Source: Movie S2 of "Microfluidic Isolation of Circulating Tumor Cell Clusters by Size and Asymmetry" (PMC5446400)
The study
The authors build a two-stage continuous-flow chip that uses deterministic lateral displacement (arrays of micropillars in rows that are progressively shifted sideways) to sort CTC clusters. They test it with CTC clusters cultured from patients with breast cancer, carried in buffer or in whole blood.

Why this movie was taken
It is part of the description of the Stage 2 pillar design. It is a high-speed video of a small CTC cluster in a device with a 30 µm high ceiling and custom asymmetric pillars. The repeated outlined shapes are these pillars, half "I"-shaped and half ellipsoidal; the paper gives Stage 2 pillars as 77 × 60 µm with 63 µm lateral gaps. Single panel, greyscale; no fluorescent marker is mentioned for this movie. No blood is visible in the two frames checked, so the fluid is probably buffer, but this is not stated. Flow direction, flow rate, frame interval and scale bar are not given for this movie.

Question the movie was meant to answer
How does a small cluster behave as it passes through an array of these pillars, in its orientation and in its path?

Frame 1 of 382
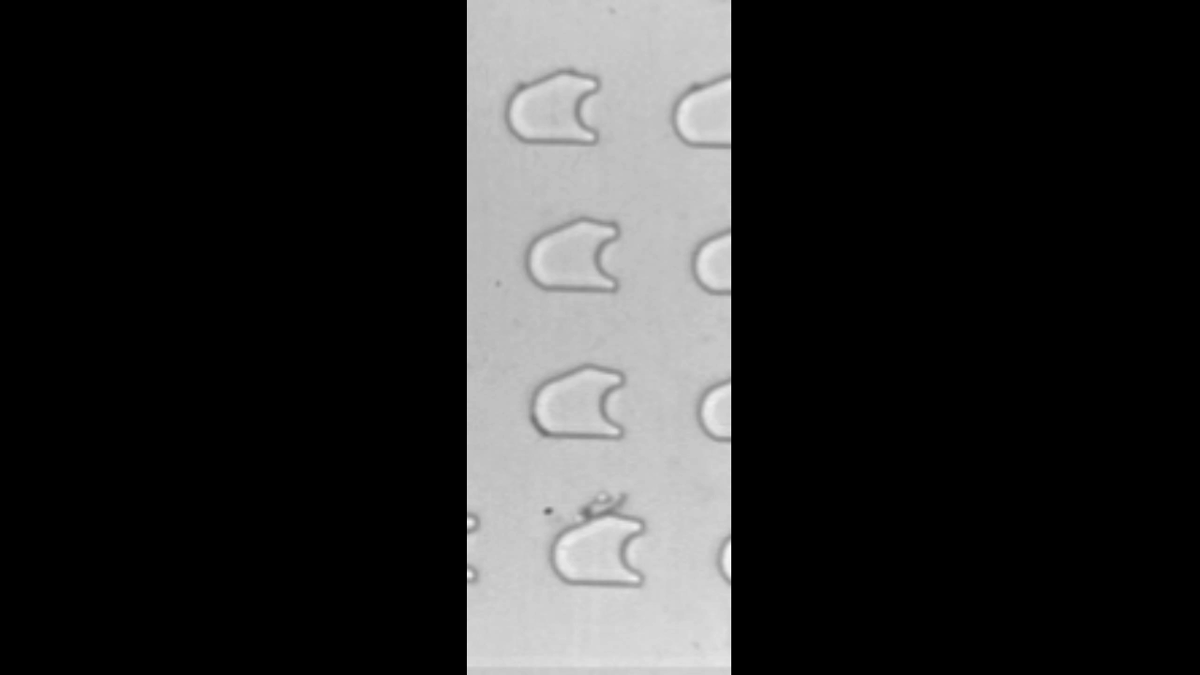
A CTC cluster is a handful of tumour cells that left a tumour together and still hold on to one another, largely through cell–cell junctions such as those built from cadherins and plakoglobin in breast cancer clusters studied elsewhere. Travelling as a group is linked in other work to better survival and far more efficient seeding of metastases, so the clusters need to be collected intact. The clusters tested here were cultured from patients with breast cancer. Deterministic lateral displacement sorts them by effective size: a particle small enough to stay within its streamline zigzags between pillars, while one whose centre is held too far from the pillar wall is bumped sideways at each row. A cluster has no single diameter, because it is irregular, soft and able to rotate, so its orientation at each pillar should influence its path. The 30 µm ceiling probably also limits how it can tilt, and the asymmetric pillars may make it turn.

At this moment no cluster can be identified with confidence. The lanes between pillars are essentially empty, with no blood cells visible, consistent with buffer. Irregular material with a small rounded body clings to the lowest full pillar; it is probably lodged debris or cell remnants, though a single frame cannot show whether it is moving.

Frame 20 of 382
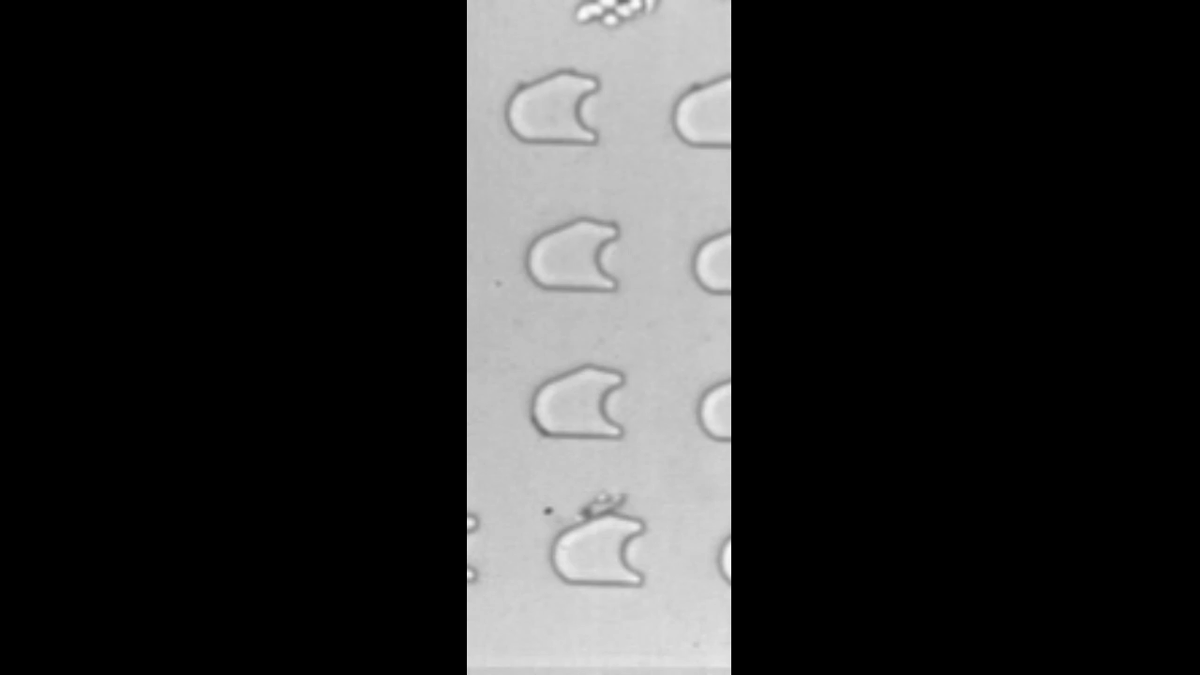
A CTC cluster is now being carried into the array. Its leading edge appears upstream of the first pillar, and by this frame at least half a dozen rounded, refractile cell bodies are visible, advancing together. Their cell–cell contacts are evidently holding against the flow so far, probably through the junctions already described, though nothing here labels them.

The visible part lies broadside to its direction of travel. Scaled from the pillar dimensions, it spans roughly 65 µm, about the width of a lateral gap, with individual bodies near 10–15 µm. More of the cluster may still be out of view, so its full shape is unknown. It straddles the pillar's concave-side shoulder and the adjoining gap, so it will probably have to turn, deform or shift sideways to pass; no contact is visible yet.

The material on the lowest pillar has not moved, which supports lodged debris or cell remnants.

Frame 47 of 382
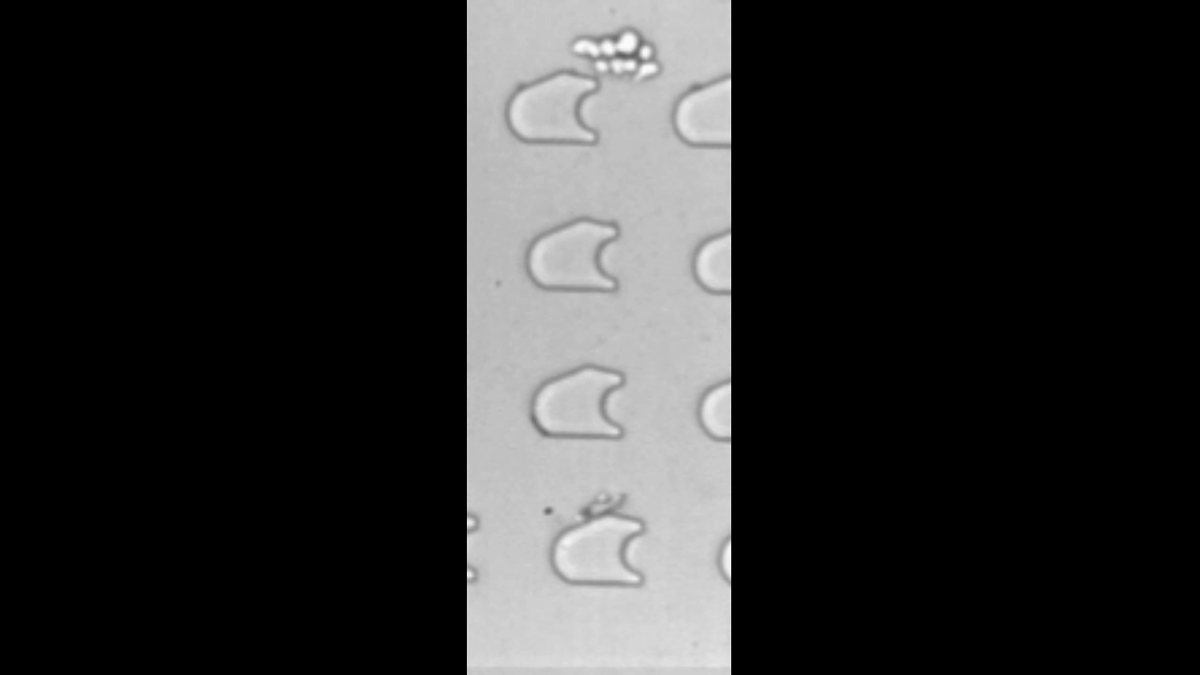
The cluster has entered whole and is starting to turn as it reaches the first row of pillars. About nine or ten rounded bodies are visible, arranged roughly as two rows, and they have kept much the same neighbours, so the group moves as one cohesive body. Scaled from the pillars, it measures about 75 by 40 µm, so broadside it is longer than the 63 µm gap.

Its gap-side end, which trailed slightly at first, has advanced further than the end above the pillar and now leads, with little sideways shift overall. Fluid slows where it meets a pillar's upstream face and speeds up into the gap, so this uneven drag probably supplies the torque; a light touch at the pillar's shoulder could add to it, but no contact is resolved. Turning would let the cluster present its narrower width to the gap. The apparent pauses are repeated images, not stalling.

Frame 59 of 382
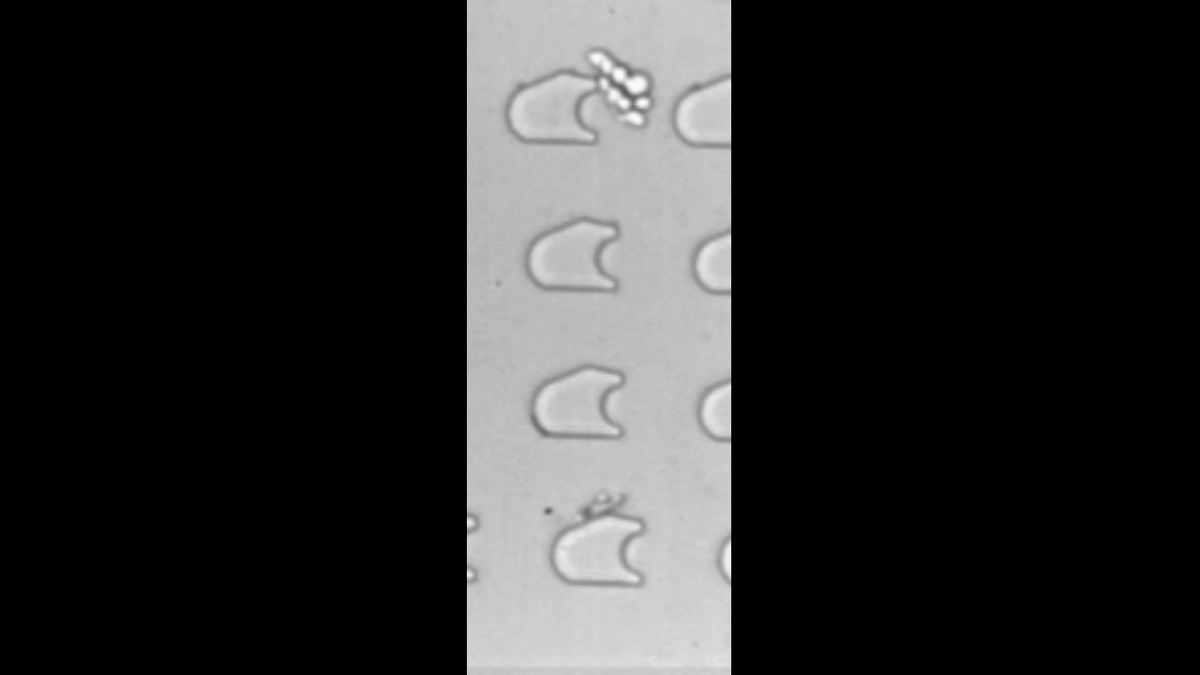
The cluster is turning into the gap as one nearly rigid body, pivoting beside the upstream tip of the pillar's concave side. Its long axis has swung roughly 40°, and its gap-side end leads into the lane while the other end still trails upstream of the pillar. Turning has cut its lateral span from about 75 to 55 µm, so it now fits within the 63 µm gap without being squeezed.

The two rows of cells, the large bright body and the tapered cell at the leading end keep their relative positions, so the junctions hold and the cells hardly rearrange. One cell in the inner row lies against or just off the pillar tip. Brief contact there may hold that side back while faster gap flow carries the far end on, but shear alone could turn the cluster too. Its centre has moved mainly downstream, so no clear sideways bump has occurred yet. The turn appears as a single step followed by repeated images, so its speed cannot be read.

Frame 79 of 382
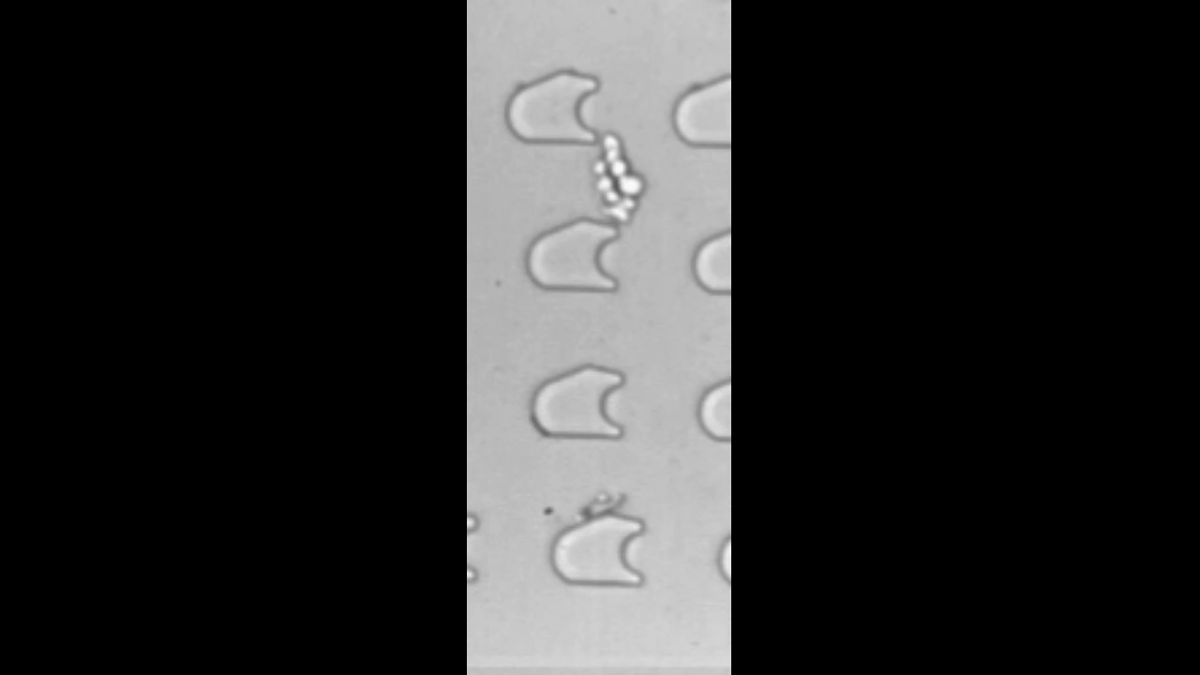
The cluster has passed the first gap lengthwise and intact, and now meets the second pillar end-on. Its long axis turned further as it slid past the pillar's concave side, ending within roughly 10° of the flow. At about 42 µm wide and still about 74 µm long, it cleared the gap by turning rather than squeezing. The converging flow probably completed this alignment. Its inner cells passed very close to the pillar's downstream tip, where a light brush may have helped.

The two rows and the large body keep their places, so the junctions still hold. Only the tapered leading cell and its small neighbour look different, as the leader reaches the second pillar's concave-side tip; this could be slight contact deformation or rolling out of plane.

The cluster's centre travelled almost straight, but the second pillar is offset about 17 µm toward the gap side, so its tip now blocks that path. Displacement therefore remains undecided: the cluster must be deflected gap-ward, a bump, or slip to the pillar's other side, a zigzag.

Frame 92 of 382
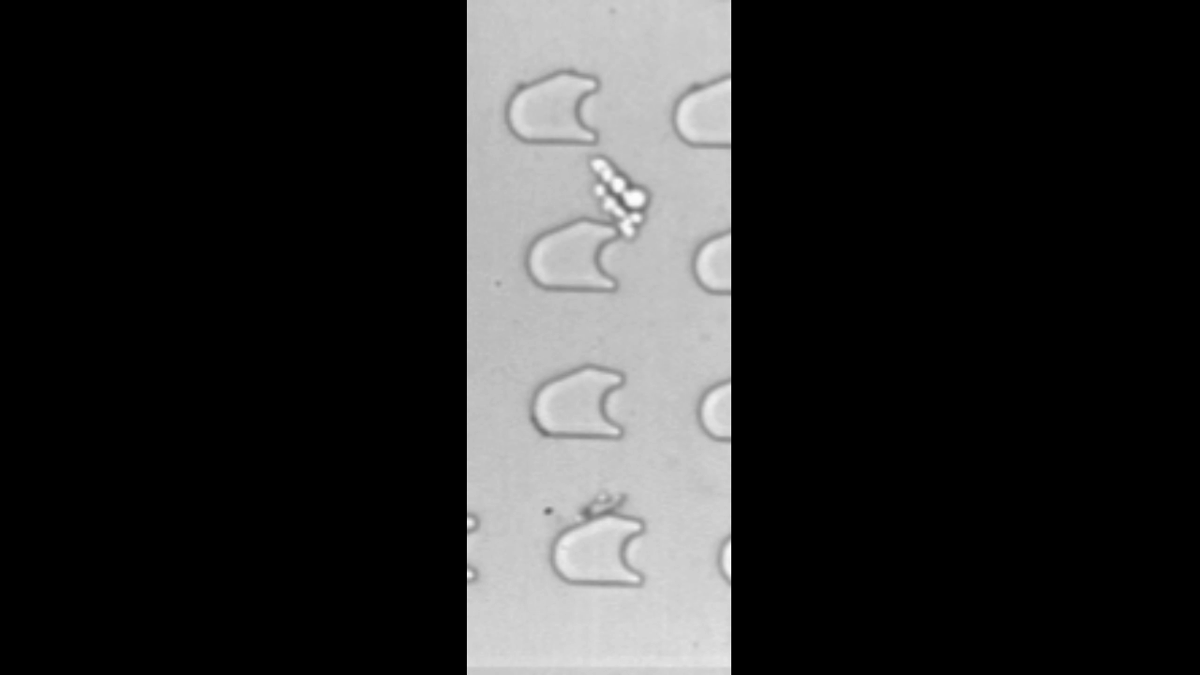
The cluster is pivoting at the second pillar's concave-side tip, and its turn has reversed. Its leading cells have slipped past on the gap side of the tip, while the trailing end has swung back behind the first pillar, tilting the long axis from about 10° to nearly 25° off the flow. The trailing end advanced about 20 µm and the front only about 13 µm, so the tip is probably holding the front back and pushing it gap-ward while flow carries the rear on. Sideways flow between the rows could also swing the rear without firm contact.

The two rows and the large body again keep their neighbours, so the junctions appear to hold. The leading cell now lies more along the flow, showing local bending or rolling at that end.

The lateral span has widened to about 50 µm, still within the gap. The front has begun a gap-ward deflection, but the centre has hardly moved sideways and the rear is still upstream of the pillar, so a bump now looks likelier than a zigzag but is unfinished.

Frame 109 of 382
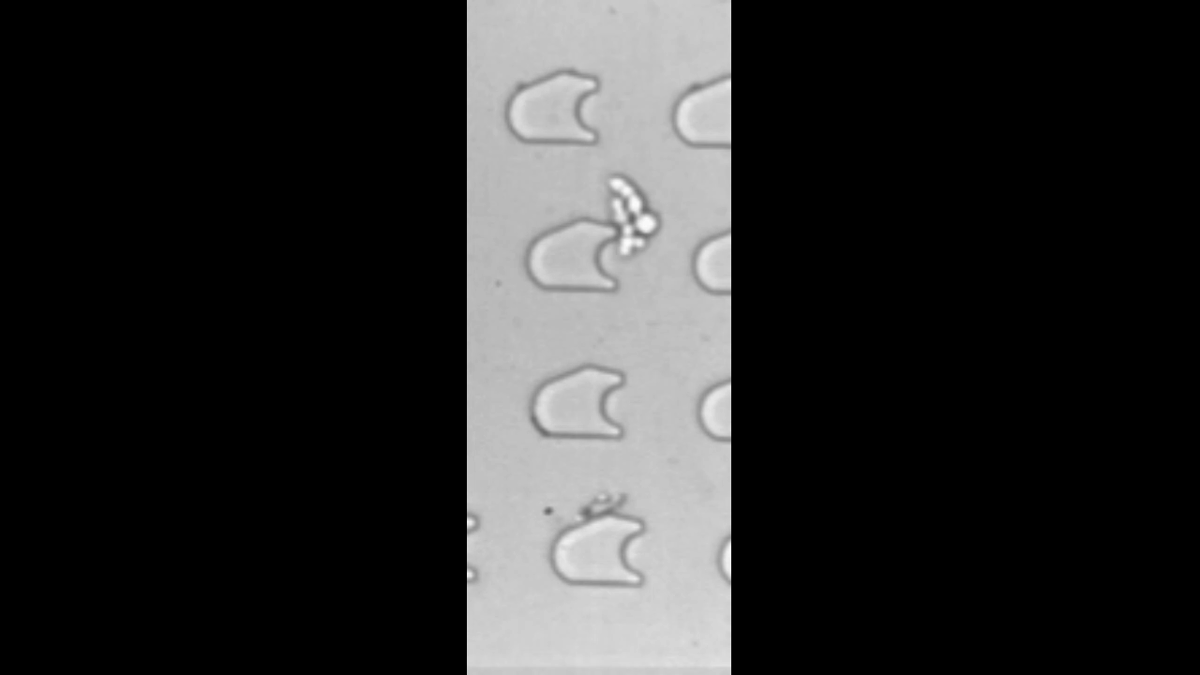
The cluster is flexing around the second pillar's concave-side tip and being steered gap-ward. It first slid forward with little rotation of its long axis, while the leading pair bent into line with the flow. The trailing end then swung gap-ward by roughly 16 µm, returning the long axis from about 25° to under 10° off the flow. An inner-row cell now appears to press on the tip, and the leading cells curl slightly behind it toward the concavity. The tip probably acts as a pivot while flow pulls both ends past it, although rolling out of plane could account for some of the curvature.

Neighbours stay together, so the cell–cell contacts probably work as flexible hinges; the earlier "nearly rigid" description holds only away from firm contact.

The cluster's centre has moved about 8–10 µm gap-ward while advancing nearly 20 µm. Most of it now lies on the gap side of the tip, so a bump is well under way, though its rear has yet to clear the pillar.

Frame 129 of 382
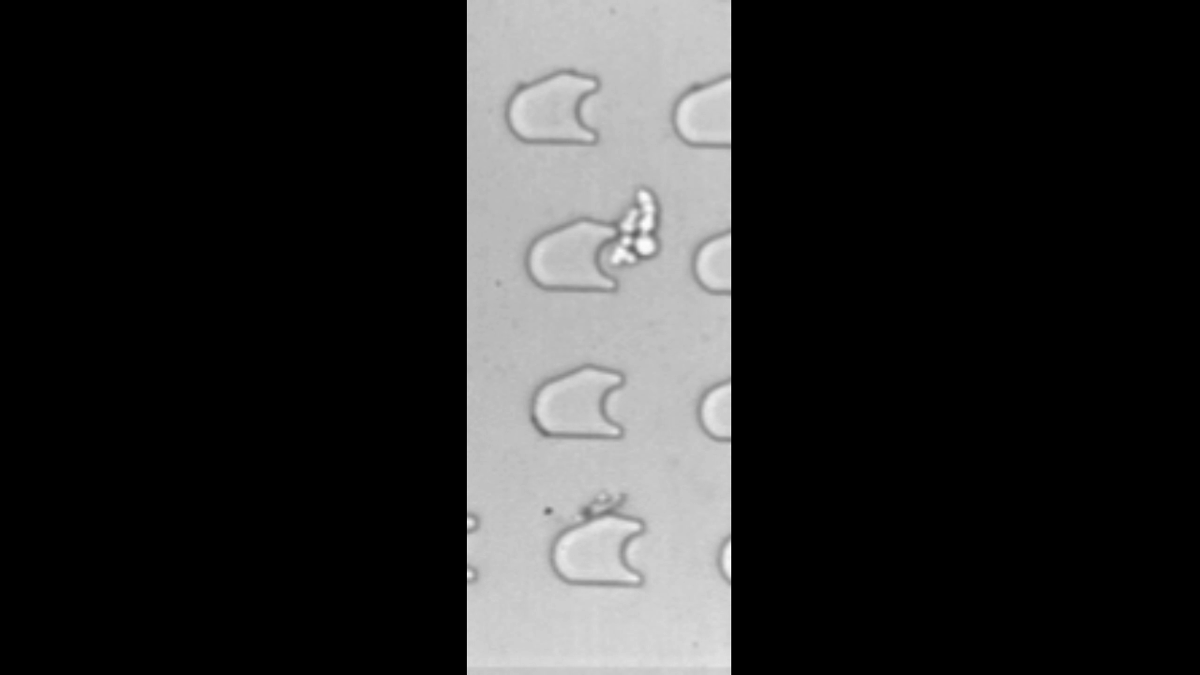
The cluster is rolling around the second pillar's concave-side tip, and this largely settles its path in favour of a bump. In one step between repeated images, its trailing end swung about 24 µm gap-ward while its leading cells dipped about 8 µm into the concavity. The long axis passed through the flow direction, from roughly 10° on one side to over 20° on the other. The large body moved about 19 µm almost straight downstream. Faster flow in mid-gap than beside the wall would turn it this way, and drag against the tip would add to that; the frames cannot separate them.

The inner row has slid along the tip, so its upper cell now lies closest. The outer row has straightened and neighbours stay together, consistent with flexible junctions that still hold.

The centre shifted only a few more micrometres sideways, but the rear now lies on the gap side, making a zigzag around this pillar very unlikely. The dipped front may yet touch the downstream tip.

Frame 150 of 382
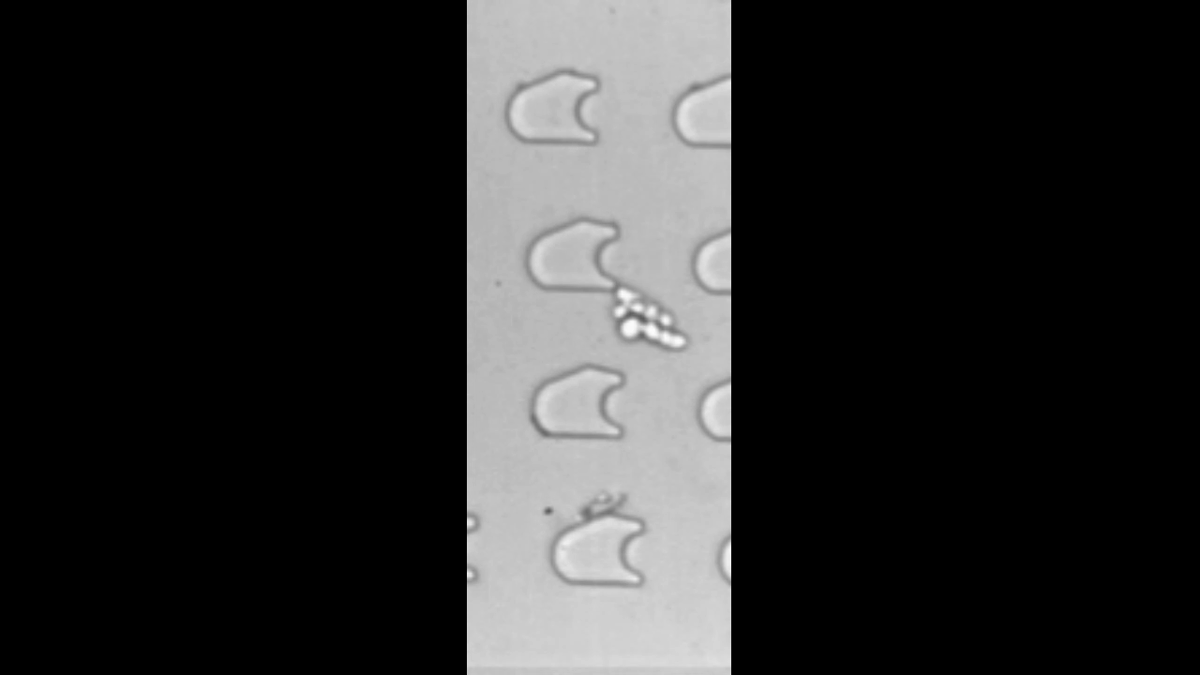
The cluster is tumbling end over end, using the second pillar's downstream tip as its pivot. The leading cells settled into the concavity and lodged against that tip, while the rear swept outward across the gap until the cluster lay almost broadside, about 70 µm long, with its far end close to the neighbouring pillar. It then swung on downstream, so the former rear now leads after a turn of just over 100°. Faster mid-gap flow pulling on an end held at the tip probably drove this.

One held cell looked elongated at the tip and has since shortened, suggesting stretch under tension, though overlapping cells could look similar. The two rows and the large body kept their neighbours, so the contacts survived.

The concavity probably gave the cluster room to pass nearly broadside, so narrowing lengthwise is not always needed. Its centre advanced about 80 µm and moved roughly 9 µm gap-ward, completing the bump, although its rear cell still lies against or beside the tip. The large body now heads for the third pillar's tip.

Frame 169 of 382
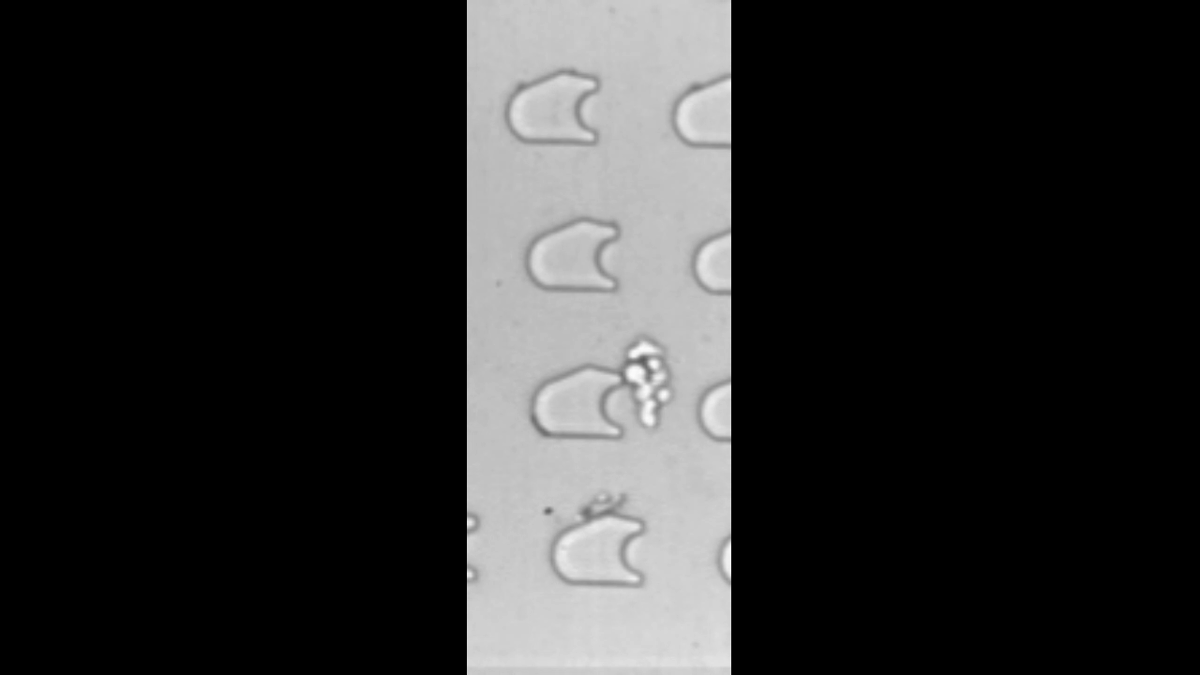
The cluster has come free of the second pillar and is now pivoting on the third, completing almost a half-turn since it met the second pillar's concavity. Its held cells left the tip intact, with no cell or fragment visible there, so that hold was temporary. The leading pair then bent downstream as the large body reached the third pillar's concave-side tip. As this body slid roughly 5 µm gap-ward past the tip, the front swung into the lane and the rear swung out, bringing the long axis from about 45° to within 10° of the flow. The tip probably held the large body back while faster gap flow pulled the front on, though shear alone could contribute.

The rear cells now fold over the large body like a cap, again suggesting flexible junctions, although overlap could exaggerate this. The cluster's centre advanced about 50 µm with almost no net sideways shift. It remains on the gap side, keeping its bumped path past a pillar offset only about 4 µm from the last.

